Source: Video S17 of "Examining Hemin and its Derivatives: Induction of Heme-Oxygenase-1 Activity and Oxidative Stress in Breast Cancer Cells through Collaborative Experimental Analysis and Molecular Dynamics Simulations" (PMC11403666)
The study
The authors compare hemin with two derivatives, hemin-tyrosine (H-Tyros) and hemin-styrene (H-Styr), in MDA-MB-231 human triple-negative breast cancer cells, looking at migration, heme oxygenase-1, apoptosis markers, mitochondrial function and reactive oxygen species (ROS).

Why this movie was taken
It is one of a series with untreated, unlabelled and compound-treated cells. Cells in a 96-well plate were loaded with 25 µM DCF-DA for 45 min, washed, then given H-Styr in medium without serum or phenol red. By file order the dose is 4 µM; the series has 2, 4 and 8 µM, and the paper's video numbering is inconsistent, so the dose is not fully certain. Green is DCF fluorescence, a reporter of intracellular ROS; the grey image is presumably transmitted light. Single panel, IncuCyte live-cell imaging, one image per hour for 24 h, with a printed clock from 0d 0h 0m to 1d 0h 0m. Field 0.75 x 0.75 mm; scale bar 400 µm.

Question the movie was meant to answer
Does the ROS signal in the cells change during 24 h with H-Styr, and if so, when and where?

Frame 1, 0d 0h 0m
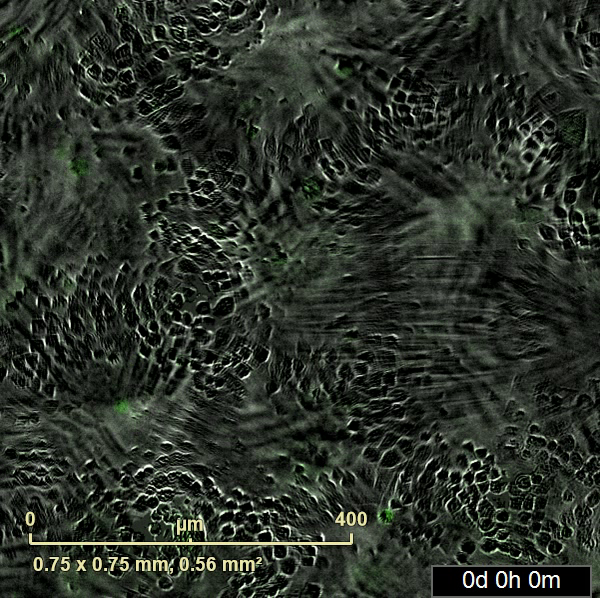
MDA-MB-231 cells fill this well as a crowded layer, and at time zero most of them hold little oxidised dye. DCF is faint across the layer and stands out in only a few scattered cells or small spots, so there is no layer-wide oxidative burst yet. The brightest spots could be stressed or dying cells, or debris that trapped dye; one frame cannot separate these.

The probe enters cells as a diacetate, esterases trap it inside, and oxidants convert it to fluorescent DCF. Mitochondria and NADPH oxidases normally supply low levels of ROS, while glutathione, catalase and peroxiredoxins remove them. H-Styr adds an iron porphyrin to that balance. From work on hemin, heme iron can drive peroxide chemistry, while heme also induces heme oxygenase-1, which breaks it down to biliverdin, CO and iron. Heme can also catalyse dye oxidation directly, so rising DCF would not identify a particular oxidant.

Where cells are in focus, they are compact, rounded to polygonal bodies roughly 12–17 µm across, less spread than the spindle shape typical of this line, perhaps because of crowding or the recent washes. The streaked, hazy areas are probably optical blur, so they should not be read as cell-free gaps.

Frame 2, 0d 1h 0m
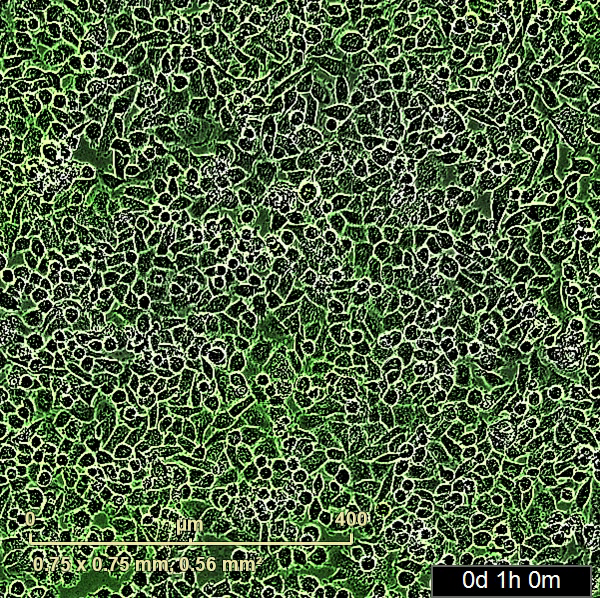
The layer now carries signal almost everywhere, rather than in a few scattered cells, but this step cannot be credited to H-Styr. The two wells that by file order should be the untreated controls, one of them unlabelled, make the same jump between 0 h and 1 h and reach about the same level as this one. Most of it is therefore probably background, autofluorescence or better focus than at time zero. Some oxidation of the dye, by peroxide from mitochondria or NADPH oxidases or by heme iron directly, may be under way beneath that level. The small cell-free gaps glow too, as expected if part of the signal is leaked dye, oxidised probe in the medium or out-of-focus light. It is stronger toward the left and lower parts of the layer, and the sharp bright cell borders come mostly from transmitted-light contrast, not ROS at membranes.

The cells are mostly polygonal to spindle-shaped and attached, with many rounded ones and some granular clusters, possibly stressed or dying. This corrects my earlier note: the uniformly compact shapes were largely blur.

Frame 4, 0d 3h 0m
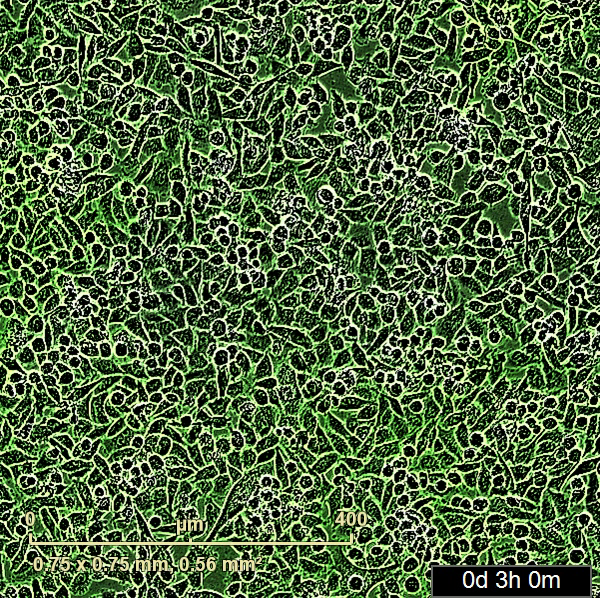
The MDA-MB-231 cells remain attached and motile while DCF climbs modestly, by about 17% between 1 h and 3 h. The gain is largest among the lower-right cells, with a smaller one in the upper right, so the lower part of the layer stays brightest rather than the whole layer evening out. This fits slow continued dye oxidation under H-Styr, with no burst or spreading wave. It is weak evidence, however: one of the two wells that should be untreated controls rises almost as much over the same two hours. The cell-free gaps still carry DCF, so intracellular ROS cannot be read directly from it.

The cells move past one another: a gap beside the granular cluster on the left fills within an hour, while gaps open or widen in the upper right. More cells are long and spindle-shaped, probably because they are re-spreading after the washes by actin-driven protrusion and new adhesions. So the oxidant load has not visibly stopped migration. Rounded cells and granular clusters persist without clearly taking over, giving no sign of widespread death.

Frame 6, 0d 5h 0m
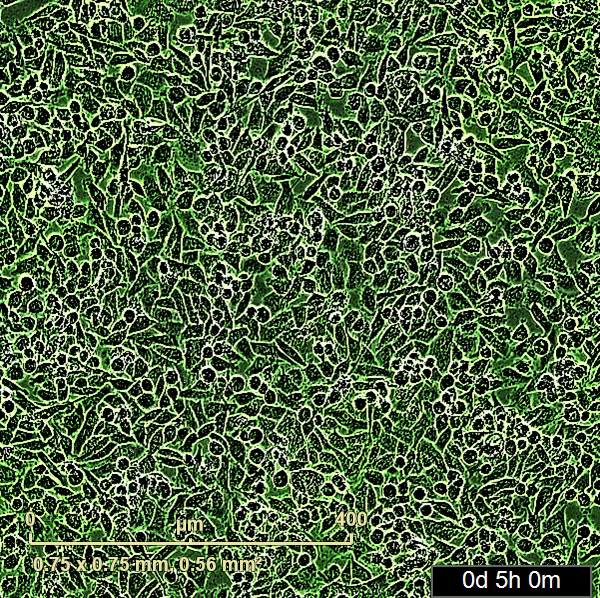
DCF accumulation pauses between 3 h and 5 h, and the layer becomes more uniform. The lower cells, brightest at 3 h, are about 10% dimmer at 4–5 h, while the upper-right cells hold or gain slightly. Across the whole layer the fall is only about 4%, and the signal stays above its 1 h level, so most of the dye oxidised so far remains. The dip may not be biological: these frames are in sharper focus, and one of the wells that should be untreated controls dims over the same hours. If part of it is real, cells could be exporting dye, since DCF is poorly retained and crosses membranes in hepatocytes (PMC8147027), or new oxidation could be slower as antioxidant defences or heme oxygenase-1 respond. The movie cannot test either.

The cells keep rearranging. A cell-free gap is again open beside the granular cluster on the left, and others appear in the centre and right, while many cells remain spindle-shaped and attached. These gaps probably reflect migration and changing cell packing. Granular clusters and rounded cells persist without clear spread, so the pause does not coincide with widespread detachment or death.

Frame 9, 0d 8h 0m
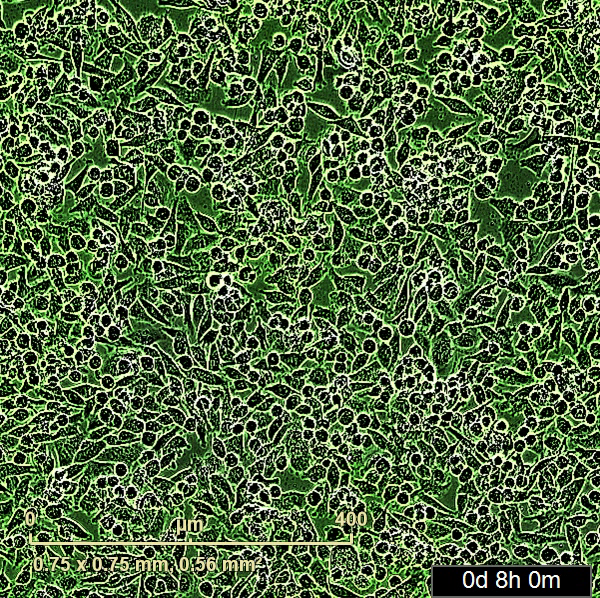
The MDA-MB-231 layer is opening up as cells draw together and cover less of the substrate. Cell-free gaps, small and scattered at 5 h, become more numerous and wider by 8 h, chiefly in the upper half and right side; clear open area rises from about 0.4% to 1.7%. Beside them, rounded cells form tight groups while spindle-shaped neighbours stay attached. My 5 h note explained the gaps by migration and repacking alone; their growth now also suggests net retraction. Weaker integrin adhesion and actomyosin contraction could cause this, prompted by serum withdrawal, crowding or H-Styr. In the wells that should be untreated controls open area does not grow over these hours, but those layers are sparser, so crowding remains a rival to the compound.

Many rounded cells keep smooth outlines without clear blebbing, so they may be loosely attached, mitotic or early in dying. A strongly refractile pair left of centre could be dividing or detaching cells.

DCF rises again, gently: the layer is about 8% brighter than at 5 h, mostly among the upper and left cells, and the gaps brighten too. Dye oxidation has resumed as a slow build-up rather than a burst, and part of the product lies outside cells.

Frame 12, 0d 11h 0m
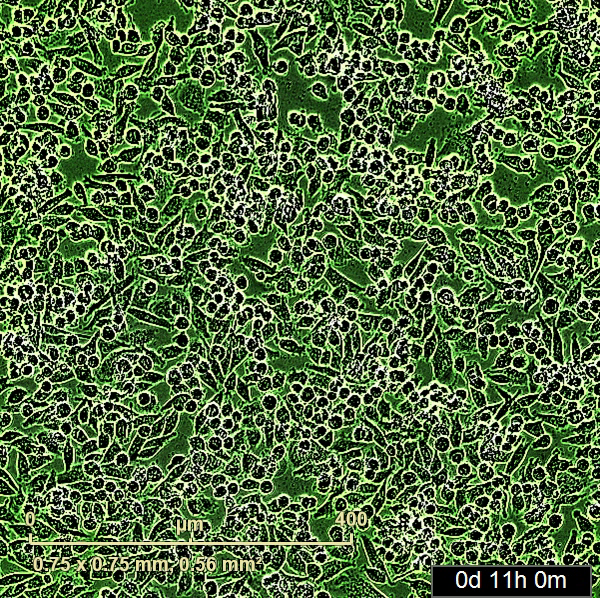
The MDA-MB-231 cells are gathering into tighter groups, and the cell-free gaps in the upper half grow and join, bringing clear open area to about 3%. A large gap near the top centre opens by 9 h and is broader at 10 h and 11 h, while rounded cells crowd into clumps along the gap edges on the upper right. Cells losing adhesion and pulling on their neighbours could produce this, which supports the net retraction suggested at 8 h. This line lacks classical cadherins (PMC2656544), so the pull would more probably pass through shared matrix or other contacts than through epithelial junctions.

Retraction is not the whole story. One gap on the right shrinks from 9 h and is occupied by elongated cells at 11 h, and a thin, flattened cell spreads into another. Protrusion and migration therefore continue beside rounding. The refractile pair left of centre is no longer recognisable by 9 h, fitting a short-lived event such as division or detachment.

DCF keeps climbing slowly, by about 8% since 8 h and most among the upper-left cells, with the gaps brightening as well. The gain outside cells means that thicker, piled-up cells cannot be its only source. Many rounded cells remain smooth-edged, so death is not established.

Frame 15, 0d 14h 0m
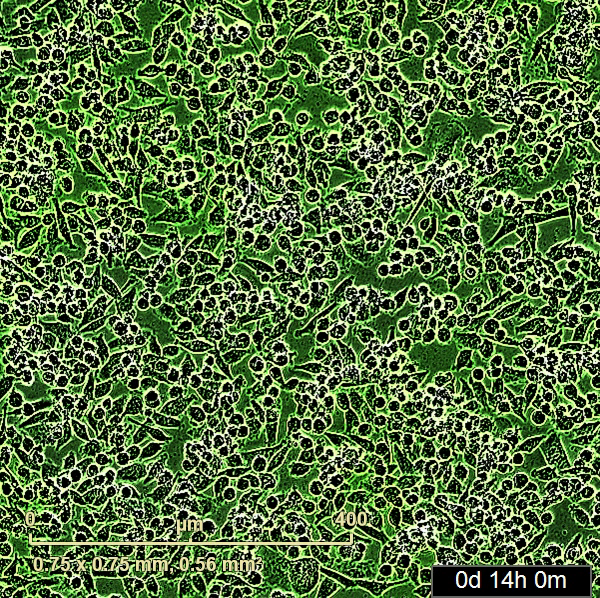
The MDA-MB-231 cells now exchange open space rather than simply losing it: the gap near the top centre stays wide through 13 h, then narrows as rounded cells crowd its edges by 14 h. Cells move into the left gap beside the granular cluster by 12 h, and a thin, flattened cell occupies the upper-right gap at 14 h, while a new gap opens right of centre at 13 h and persists. Clear open area stays near 3% throughout, which weakens my reading at 11 h of steadily advancing retraction. Rac-driven protrusion and actomyosin contraction probably run side by side, with clustered cells still rounded and many neighbours still spindle-shaped.

DCF continues its slow rise, by about 10% since 11 h. It gains in most parts of the layer and stays strongest around the upper-left cells, while the gaps brighten by a similar fraction. Dye oxidation therefore continues during the hours when net retraction stalls. Because cells and gaps rise together, leaked dye or oxidation in the medium may contribute as much as ROS inside cells. Granular clumps are more widespread, perhaps from piling up or early death; clear blebbing is not resolved.

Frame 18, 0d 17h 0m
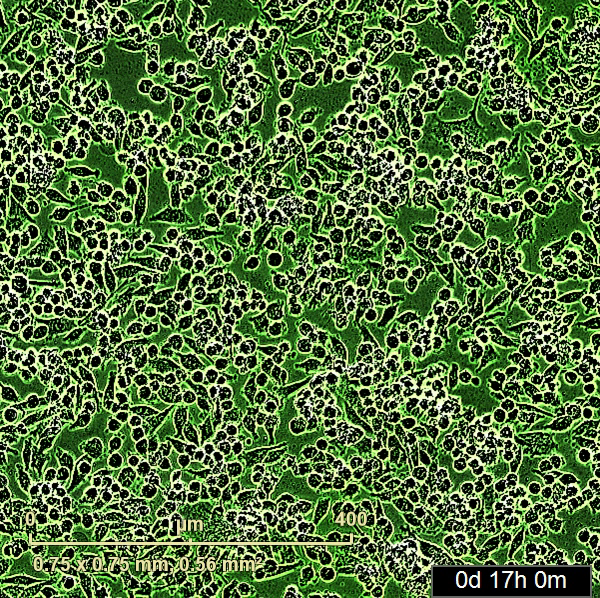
The MDA-MB-231 cells resume net retraction, so the exchange of space I described at 14 h was a pause rather than a lasting balance; clear open area grows from about 3% to 5%. The top-centre gap reopens by 16 h, and at 17 h a broad gap appears in the upper left where cells had been packed, with rounded cells drawn into clumps and chains along its edges. Weakening integrin adhesion under actomyosin tension could produce this. Adhesion is not lost everywhere: a pointed, spread cell beside the left-hand gap holds its place throughout, and the thin, flattened cell in the upper right persists.

A large, smooth round cell left of centre stays round from 15 h to 17 h without visibly dividing. It may be delayed in mitosis or simply poorly attached; DNA labelling would be needed to tell.

DCF changes little overall, ending only about 3% above 14 h. The upper-left cells dim slightly while those on the right brighten, so the signal becomes more even, and the gaps hold their level. The rise so far is therefore kept rather than lost. Retraction resumes without a sharp oxidative burst, although slow oxidation balanced by dye loss could look the same.

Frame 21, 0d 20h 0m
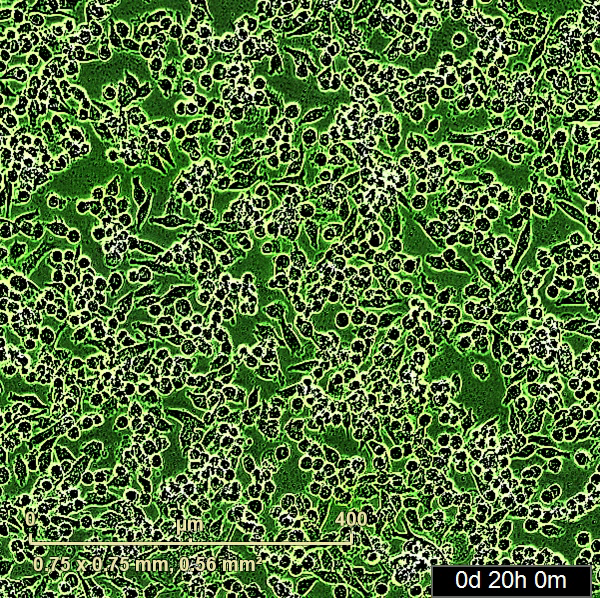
The MDA-MB-231 cells continue net retraction, pulling into denser clumps joined by stretched cells, and clear open area reaches about 7%. The gap beside the left granular cluster becomes much broader by 20 h, and another expands right of centre, leaving a small cell isolated inside it. Actomyosin tension outpulling integrin adhesions would explain this. In the two wells that should be untreated controls cells show no such net retraction over these hours, so H-Styr may contribute, but those layers are sparser and crowding is not ruled out.

The thin, flattened cell in the upper right shows tension acting on remaining anchors: its concave edges are drawn into thin arms by 19 h, and one arm is gone by 20 h, leaving a narrower, elongated cell. It therefore lost its spread form after 17 h. Elsewhere, a long spindle cell extends along the right-hand gap, so polarity and adhesion persist in some cells.

The large round cell remains through 19 h but is not recognisable at 20 h; detachment, movement or late division are all possible.

DCF rises with this phase, by about 9% since 17 h, to its highest level so far, some 60% above 1 h. The gain is spread across cells and gaps alike. It could be continued heme-driven oxidation, dye released by rounding cells, or both; the two changes coincide, which does not show that ROS causes retraction.

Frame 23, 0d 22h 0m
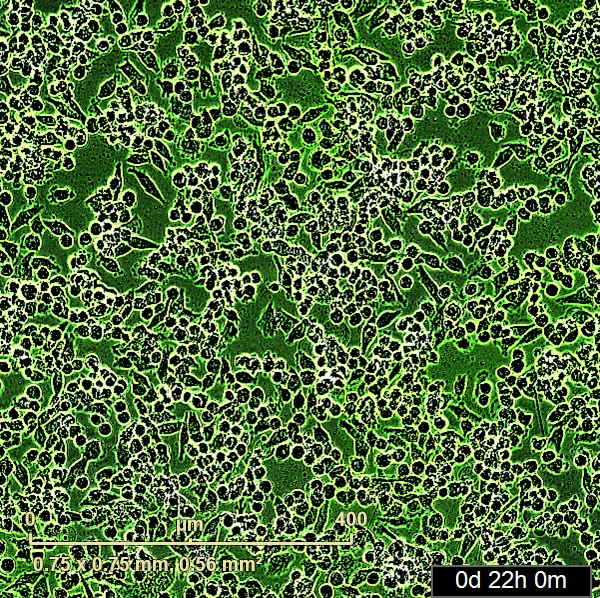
The MDA-MB-231 layer keeps breaking into clumps and strands. A broad gap opens in the upper right by 21 h, where stretched and rounded cells lay at 20 h. It persists at 22 h, while the gap below it widens and a chain of rounded cells is left between them. Such chains probably form when cells keep contact with each other after their hold on the substrate weakens.

The long spindle cell beside the right-hand gap is no longer recognisable by 21 h, so its polarity was short-lived. Other spindle cells persist beside the left gap, and cells now occupy the lower part of the gap right of centre, so protrusion and movement continue.

DCF stops climbing and slips about 5% from its 20 h level, which could mean that the probe is running out, that dye is lost as fast as it forms, or that oxidation has slowed. It is locally stronger at 22 h in upper-centre cells and in that same gap right of centre. Because the gap holds signal without cells, dye released nearby or uneven background is as likely as new oxidation. Death remains unproven.

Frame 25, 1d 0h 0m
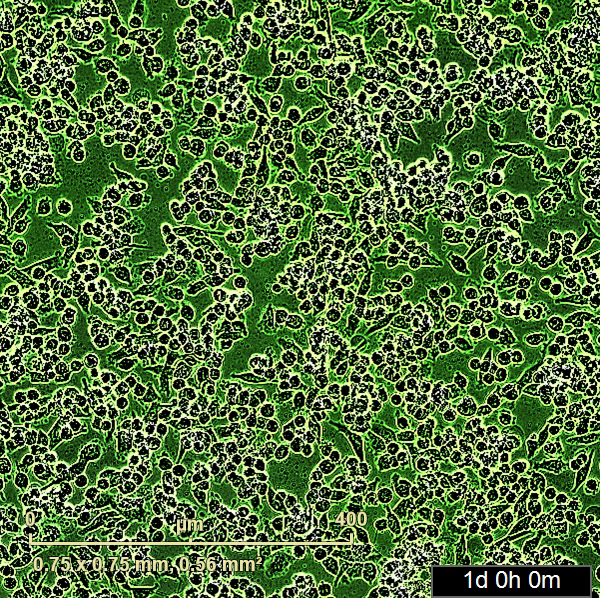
The MDA-MB-231 cells end the day still regrouping, with retraction on the left and refilling on the right. The spindle cells beside the left gap are gone from it by 24 h, and open space now runs around the granular cluster. In the upper right, the chain of rounded cells breaks up into a compact group by 23 h, while cells from below move into the lower gap. Rounded cells also occupy much of the gap right of centre by 24 h. Migration, or drift of loosely attached cells, could explain this refilling.

DCF in that gap and the upper-centre cells fades by 23 h, so the local signal at 22 h was probably a background fluctuation, not new oxidation. The layer as a whole stays on a plateau.

Over the day DCF builds up slowly, about 60% from 1 h to 19–20 h, then levels off. The two wells that should be untreated controls stay flat after the first hours and their open space shrinks, so both the build-up and the retraction probably belong to treatment. Neither is specific to H-Styr: wells that by file order hold hemin also gain DCF. Because gaps brighten as much as cells, heme oxidising dye in the medium could account for part of the rise, and without death markers toxicity cannot be judged.

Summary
MDA-MB-231 cells trap DCF-DA and convert it to fluorescent DCF when oxidants outpace glutathione, catalase and peroxiredoxins. H-Styr brings heme iron, which may add peroxide chemistry or oxidise the probe directly. In colon cells, the related hemin raises ROS and induces heme oxygenase-1 (PMC7511955); this movie cannot show the enzyme.

The jump between the blurred 0 h frame and 1 h is not a drug response, because wells that should be untreated make it too. From 1 h the DCF signal builds slowly: it pauses at 4–5 h, resumes by 6 h, reaches about 60% above its 1 h level at 19–20 h and then levels off. Cells and cell-free gaps brighten together.

The cells also change. At 5 h they formed a nearly continuous layer of spindle-shaped, polygonal and rounded cells. Clear open area then grew from under 1% to about 7% by 20–24 h, with many cells rounded and clumped and fewer spindle-shaped cells between them. Weakened integrin adhesion under actomyosin tension is a likely cause. Some gaps refilled, so movement continued.

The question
Yes, the DCF signal changes: it rises gradually across the whole layer from 1 h to 19–20 h, with no sharp burst, and stays near a plateau to 24 h (about 17% above 1 h at 3 h, 30% at 11 h, 45% at 14 h and 60% at 20 h). It is stronger in the lower cells at 3 h and the upper-left cells at 11–14 h, but no region holds a lasting lead. The two wells that by file order should be the untreated controls stay flat from 1 h to 24 h, so the rise probably depends on treatment. It is not specific to H-Styr: the 8 µM H-Styr well and the presumed hemin wells rise too. Where the ROS sits is not answered. The gaps roughly double in brightness, so leaked dye and probe oxidised in the medium contribute, and a rise in DCF may partly be heme chemistry. The control wells are sparser and their identity is inferred, and these are display values from one well each.

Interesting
First, cells and empty gaps brighten together while presumed untreated wells stay flat. Heme may be oxidising leaked probe in the medium, or oxidised dye may be leaving stressed cells; DCF is poorly retained in hepatocytes (PMC8147027), and some compounds convert the probe without cells (PMC9329753). I am confident of the shared rise, not its source. Cell-free wells with probe and H-Styr, medium swaps at 10 h and a genetically encoded peroxide sensor such as HyPer7 would separate these.

Second, a nearly continuous layer at 5 h becomes rounded clumps separated by gaps at 20–24 h, whereas open space shrinks in the presumed untreated wells. H-Styr could weaken adhesion, but this layer was more crowded, and the 8 µM well opens less than this one, so the effect does not follow dose. Confidence in the change is high, in the cause low. Wells matched for density, with annexin V, a caspase-3/7 reporter and paxillin staining, would test this; N-acetylcysteine would show whether retraction needs oxidants.

Third, rounded cells stay in groups and chains while gaps open and refill, although this line lacks classical cadherins (PMC2656544). Shared matrix or other contacts may hold them, or loose cells may simply drift together. I am fairly sure of the grouping, unsure of the mechanism. Nuclear tracking, gentle washing, fibronectin staining and calcium removal would help distinguish these.

